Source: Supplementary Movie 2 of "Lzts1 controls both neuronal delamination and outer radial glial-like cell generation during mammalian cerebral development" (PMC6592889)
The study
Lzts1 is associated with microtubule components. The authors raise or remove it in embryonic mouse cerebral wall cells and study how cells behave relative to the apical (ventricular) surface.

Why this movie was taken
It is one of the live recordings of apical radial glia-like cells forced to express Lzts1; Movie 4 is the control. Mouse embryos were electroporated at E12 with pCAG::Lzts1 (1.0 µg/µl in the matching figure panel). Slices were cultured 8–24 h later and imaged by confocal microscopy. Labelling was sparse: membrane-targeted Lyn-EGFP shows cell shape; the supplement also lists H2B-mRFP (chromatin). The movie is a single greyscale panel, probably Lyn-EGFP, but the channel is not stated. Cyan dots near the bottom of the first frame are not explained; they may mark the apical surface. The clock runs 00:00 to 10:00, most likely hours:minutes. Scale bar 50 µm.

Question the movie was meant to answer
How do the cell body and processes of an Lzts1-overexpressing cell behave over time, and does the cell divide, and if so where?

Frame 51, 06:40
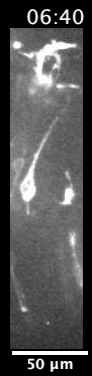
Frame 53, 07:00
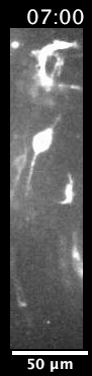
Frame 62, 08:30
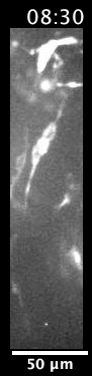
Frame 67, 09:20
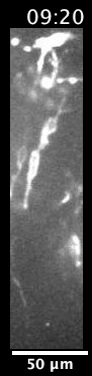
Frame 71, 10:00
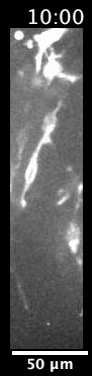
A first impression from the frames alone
The free apical tip becomes fixed in mid-wall and the daughter's process refills to almost the same point after mitosis. Until about 06:20 the apical tip moves freely, first withdrawing and then travelling with the soma. Around 06:30-06:40 it stops some 75-85 µm from the surface while the soma runs on, so the tail is stretched. The tail is nearly invisible in the round mitotic cell, yet at 08:20-08:40 a process brightens along the same line and ends at almost the same level in a small bright foot. That foot holds to 10:00. The inference is that the tip gained an adhesion inside the tissue, and that a thin membrane thread kept the track through mitosis, like a retraction fibre, and guided regrowth. The apical daughter would then inherit a new non-ventricular attachment point.

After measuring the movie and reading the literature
Brain progenitor's thinned tail refills after division
In one mouse progenitor that had let go of the inner brain surface, the trailing process faded to faint beads while the cell divided and a daughter's process then appeared on the same line; the endmost bead kept moving by about 10 µm, so the movie does not show that the tip had anchored inside the tissue.

First what fails or is missing. The claim needs a tip that stays put, a thread that stays whole, and proof that it guides the daughter. The first came out against it, the second is not seen, the third cannot be tested in this movie. Everything below on the free remnant rests on one cell and one division.

A mouse progenitor forced to express Lzts1 lets go of the ventricular surface, withdraws its apical process, shoots its soma basally, rounds and divides. Until 06:20 the tip withdraws slowly; then tip and soma advance together, and from 06:40 to 07:00 the soma runs on about 30 µm while the tail end pauses for about two frames. The tail is really stretched. But the bead at its end then slides about 10 µm towards the ventricle and back by 08:20, while a stationary dot nearby hardly moves. The bead is not noise: the same place is empty before and after. It may be the tip, or shed debris. The daughter's foot holds about 85 µm from the surface in frames 63-71, but 6-13 µm from the bead's mitotic positions.

The refilling stands better. Tail contrast drops from 60-84 to about noise and returns to 80-113 within 10-20 minutes of division. The former basal process, the tail and the daughter process share one line to about 1 µm on average. The distal stretch is undetectable for about 80 minutes, so continuity is inferred.

Fading and return on the same line occurred in 2 of 2 other movies with a division: the surface-attached apical process of Movie 3 and the basal process of control Movie 4. So the fading needs neither Lzts1 nor detachment. Neither case is a free remnant. A retracted tip parks in mid-wall in Movie 3 but not Movie 1. Two unrelated cells end at the level of the foot, so tissue could set it.

The source paper calls this cell Type B, states a maintained process only for Type C, and draws a short process on the Type B apical daughter without comment. Its model draws contraction around the trailing process, not an anchor. Supplementary Fig. 7 concerns dose only. The nearest paper I opened describes the same thinning to varicosities, thickening in one daughter and guidance of the sister, in human basal fibres; mouse basal progenitors with a short apical remnant in mitosis are also known.

I conclude: a new instance of known mitotic thinning and refilling, here in one free-ended remnant. A depth stack with a brighter membrane label would test continuity; cutting the thread at metaphase would test guidance.

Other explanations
1. Tip anchored in mid-wall with a guiding retraction fibre (first reader): about 8%. For: tail stretches at 06:40-07:00; foot steady in frames 63-71. Against: bead excursion of 10 µm, foot offset 6-13 µm, no adhesion marker. An adhesion gained only after mitosis by the daughter's foot is untested.
2. Breakage or full withdrawal, then new growth along a radial corridor: about 15%. For: distal signal at noise; the bead could be shed debris, since it vanishes after frame 60. Against: proximal tail visible through frame 56, beads near the line, end reached in about 20 min.
3. End level set by tissue (compatible with 1, 2 or the best explanation; not excluded). For: an unrelated bright cell has its lower edge at y 201-206, and a dim neighbour ends at about y 204-210 from frame 52, the level of the foot. Against: nothing measured.
4. Thread belongs to the dim neighbour: under 5%. Two separate ridges in frames 53-56. The neighbour's haze lies close to the bead columns, so this is not zero for the bead.
5. Display artefact: soma saturates, but the tail was measured as local contrast and drift is small. Movement in depth stays open.

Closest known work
Nearest: PMC5290330 (opened). Human radial glia basal fibre thins in M phase to intermittent varicosities, then thickens in one daughter while the sister grows its own along it. Same: fading, beads, refilling, guidance. Differs: basal fibre in contact with the basal lamina, apical division. Left as new: one free-ended apical remnant in a mouse cell dividing away from the surface.
PMC2398773 (opened): mouse basal progenitors retract the apical process before mitosis; about a third of mitotic ones have a short apically directed extension, read as its remnant. Not followed into daughters in the passages read.
PMC6592889 (source, opened): Type C keeps its apical process through mitosis.
PMC7619237 (opened): elongated cells keep protrusions in isomorphic mitosis; here the soma rounds.
PMC11098750 (opened): mitotic human basal radial glia with apical processes; basal process inheritance and regrowth followed.
PMC7892903 (opened): review; some IPs shed apical processes in G2, then MST and division in SVZ.
PMC7614879 (abstract only): retraction fibres give a memory of interphase shape.

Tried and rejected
Drift (fiducial within about 3 µm); repeated frames (only the title hold); neighbour's process (separate ridge); saturation. Bead as noise: rejected by local controls before, after and beside it. Fixed tip in mitosis: rejected. Automatic tip thresholds caught the dim neighbour at x about 20 in some of frames 61-71, so the foot was remeasured in a narrow window. Ridge positions at rows 200-210 in frames 53-60 not used, because they are noise. Uniqueness of the behaviour to Lzts1 or to a detached remnant: rejected for fading itself, since the control shows it. Searches on retraction fibres in tissue, re-extension and basal radial glia gave no closer case among open papers.

